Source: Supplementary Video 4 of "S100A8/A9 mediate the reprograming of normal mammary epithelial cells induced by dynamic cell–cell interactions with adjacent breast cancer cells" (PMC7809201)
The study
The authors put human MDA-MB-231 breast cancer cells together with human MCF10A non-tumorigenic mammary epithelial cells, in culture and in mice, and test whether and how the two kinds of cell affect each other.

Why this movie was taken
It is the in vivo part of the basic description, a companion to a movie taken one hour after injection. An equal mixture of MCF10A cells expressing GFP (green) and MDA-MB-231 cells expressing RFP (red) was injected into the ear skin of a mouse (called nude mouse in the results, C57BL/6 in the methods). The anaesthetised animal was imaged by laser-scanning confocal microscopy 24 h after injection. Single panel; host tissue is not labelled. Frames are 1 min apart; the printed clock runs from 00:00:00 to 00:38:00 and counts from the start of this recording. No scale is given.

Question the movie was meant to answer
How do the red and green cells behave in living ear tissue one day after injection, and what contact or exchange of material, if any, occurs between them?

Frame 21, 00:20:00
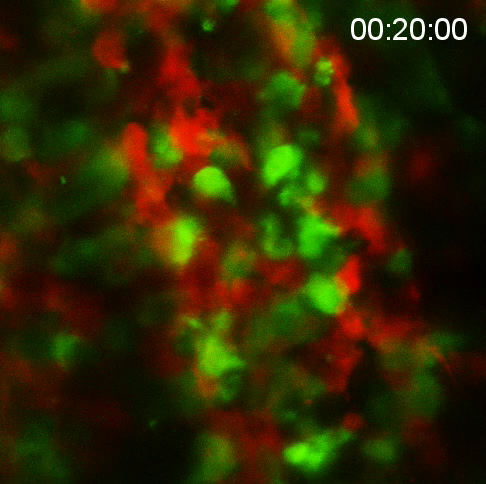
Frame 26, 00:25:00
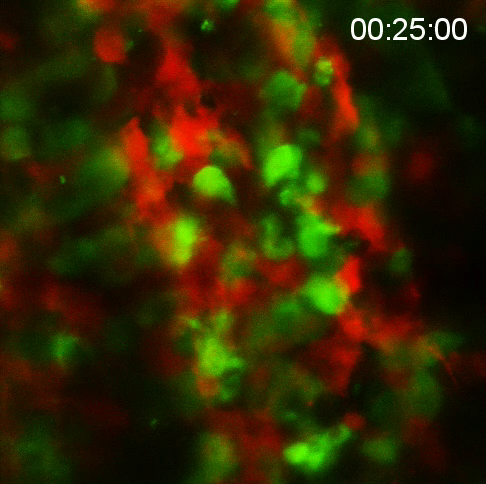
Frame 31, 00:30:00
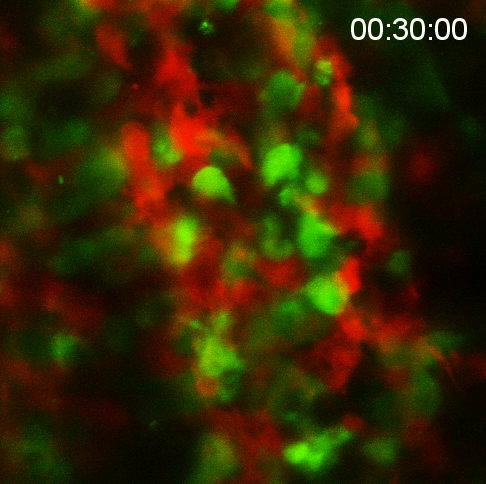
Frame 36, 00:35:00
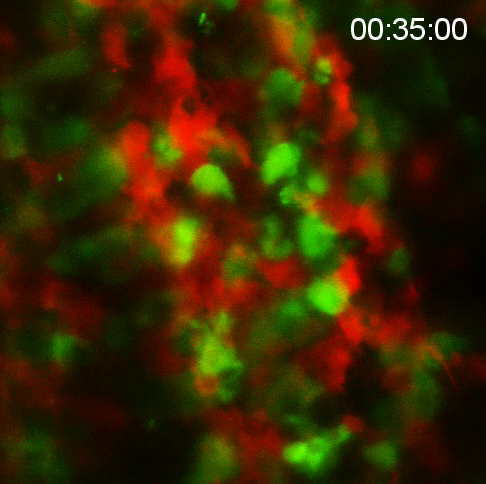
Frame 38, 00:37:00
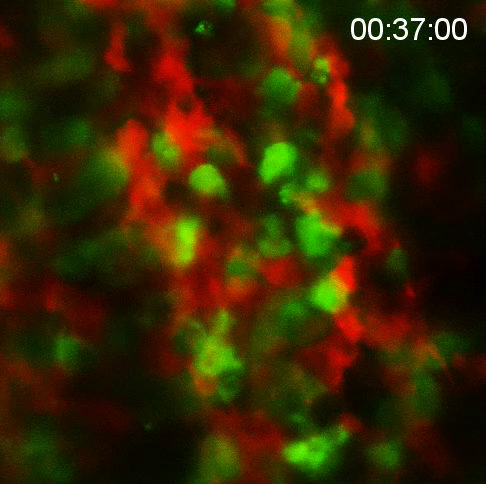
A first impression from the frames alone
An MDA-MB-231 cell sharpens its end to a point and apparently loses the tip as a fragment. Seen: the blunt end becomes a narrow point by frame 26. One minute later it is blunt again with a small RFP-bearing piece just beyond it, while the cell body stays put. Inference: a retraction fragment, a pinched-off large vesicle, or nibbling by an unlabelled host phagocyte. It is the most direct sign here of a source for transferable cancer-cell material, and it is fast. At least one faint speck was present earlier, so the source is not certain.

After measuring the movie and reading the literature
Pointed cancer-cell end is a brief dent
In one cancer cell in a mouse ear, the end looked pointed for about three minutes because a dark, unlabelled indentation cut into its side and then filled in again; a small red speck appeared nearby one minute later, but tests do not show that it came from this cell or was carried off by another cell.

Tests that failed or could not be run come first. If a passing cell had carried off the speck, a dark body should lie at the speck. None was found in 0 of 7 frames, although a synthetic 15% deficit placed there was found in 7 of 7. The track of that body has p = 0.067 against shuffled frames. Host cells are unlabelled, there is one plane and no scale, and Supplementary Fig. S1d could not be opened.

What is seen concerns one cell. One day after human breast cancer cells (red) and mammary epithelial cells (green) were injected into a mouse ear, a red cell's end narrows from about 22 to 11 px by frame 26 and is 20 px wide a minute later. The field is steady to 0.1 px. The point is not a drawn-out tip: one flank goes dark, from 76 to 50, and refills to 82, with green unchanged. A small red speck is visible from frame 27 about 13 px to the side of the former point, and moves away.

What may have made the dent is inferred. The neighbouring red cell's corner dipped and refilled first, then the gap, then this flank, in steps of 11-14 px/min. It is the only such chain in the searched field, and the only chain among 17 dent events in the movie. The 1 h movie had no dent in 120 frames, with 48 of 60 synthetic dents recovered. A leukocyte squeezing through is plausible: neutrophils enter such injected ear deposits (PMC6603174). I give a passing body about 60% and the cell's own edge movement about 25%.

Whether material was lost cannot be told. The cell end's red total does not fall, but a piece of 0.4-2% would not show. Specks were present nearby from frame 12, and none was detected on the body's path in frames 21-26. In favour of a link are only the one-minute timing, the nearness (chance 0.041 per frame for a random point, uncorrected) and a tail pointing to the cell. I put origin from this end at about 20%.

The paper arrows this same speck in Fig. 1g at 31 min as a migrating extracellular vesicle. It does not show where it starts. Nibbling of grafted tissue by host neutrophils and macrophages is known (PMC10798984). What remains new is small: in this one cell the apparent tip loss is better read as a dent, and the published speck has no demonstrated source or carrier.

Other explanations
For the shape: (a) the cell's own edge retracting and re-spreading, about 25%: for, many of the 17 dent events are single and need no passing body; against, the neighbour's corner dipped first and the order is directed. (b) Cell end dipping out of plane, about 10%: against, one-sided bay and steady green. (c) Noise, shift or compression, under 5%: shift 0.1 px or less and a graded change over 3 frames. For the speck: (d) fragment shed or pinched from this end, about 12%: for, next frame, close by, tail pointing back to the cell's shoulder; against, sideways of the point, earlier specks, no neck seen. (e) Nibbling by a phagocyte, about 8%: for, contact just before; against, 0 of 7 frames show a carrier at the speck. (f) Unrelated debris or vesicle coming into the plane, about 60%: for, earlier specks in this area and a rising signal (525 to 2,500); against, timing and position: a random point lies within 11.5 px of a dark deficit with chance 0.041 per frame, a value not corrected for the choice of event. (g) Debris already carried by the passing body, about 12%; no speck was detected along its path in f21-26. The rest is undecided.

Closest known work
PMC7809201 (source, passages read): same speck, published as a migrating extracellular vesicle; adds nothing on its origin. PMC6603174 (opened, passages read): nearest for the body: tumour cells in mouse ear dermis recruit neutrophils, intratumoral ones mostly in contact with tumour cells, 8.8 um/min on day 0. Same site; neutrophils labelled, mouse tumour cells; no dents or pick-up in the passages read. PMC10798984 (opened, passages read): nearest for nibbling: recipient cells holding donor skin-graft material in mice at 8 days, with neutrophil and macrophage trogocytosis. Fixed-time images of grafts, not breast cancer cells. PMC8850298 (trogocytosis review) and PMC4358226 (macrophage capture of melanoma antigen): abstracts in search only. What is left as new: one dent-like shape change next to a published speck, with its start not shown in the paper; no new process.

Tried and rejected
Came out against me: (1) carrier at the speck: 0 of 7 frames; (2) chain of deficits against shuffled frames: p = 0.067; (3) straight-line prediction for f27 is (137,118), about 12 px from the speck; (4) no speck on the body's path in f21-26; (5) of the earlier specks tested, none had a deficit nearer than 12 px in the same frame or 19 px in the frame before; (6) my earlier '27 events' were 27 detections, 17 events, of which 16 do not form a chain. Not decisive: red budget of the cell end (0.4-2% cannot be seen); the synthetic dents in Video 3 missed 12 of 60. Rejected: stage shift, focus jump, saturation, splice. Could not be run: host-cell identity (no label), depth (single plane), continuity of the speck between 1-min frames, physical speed (no scale), Fig. S1d.

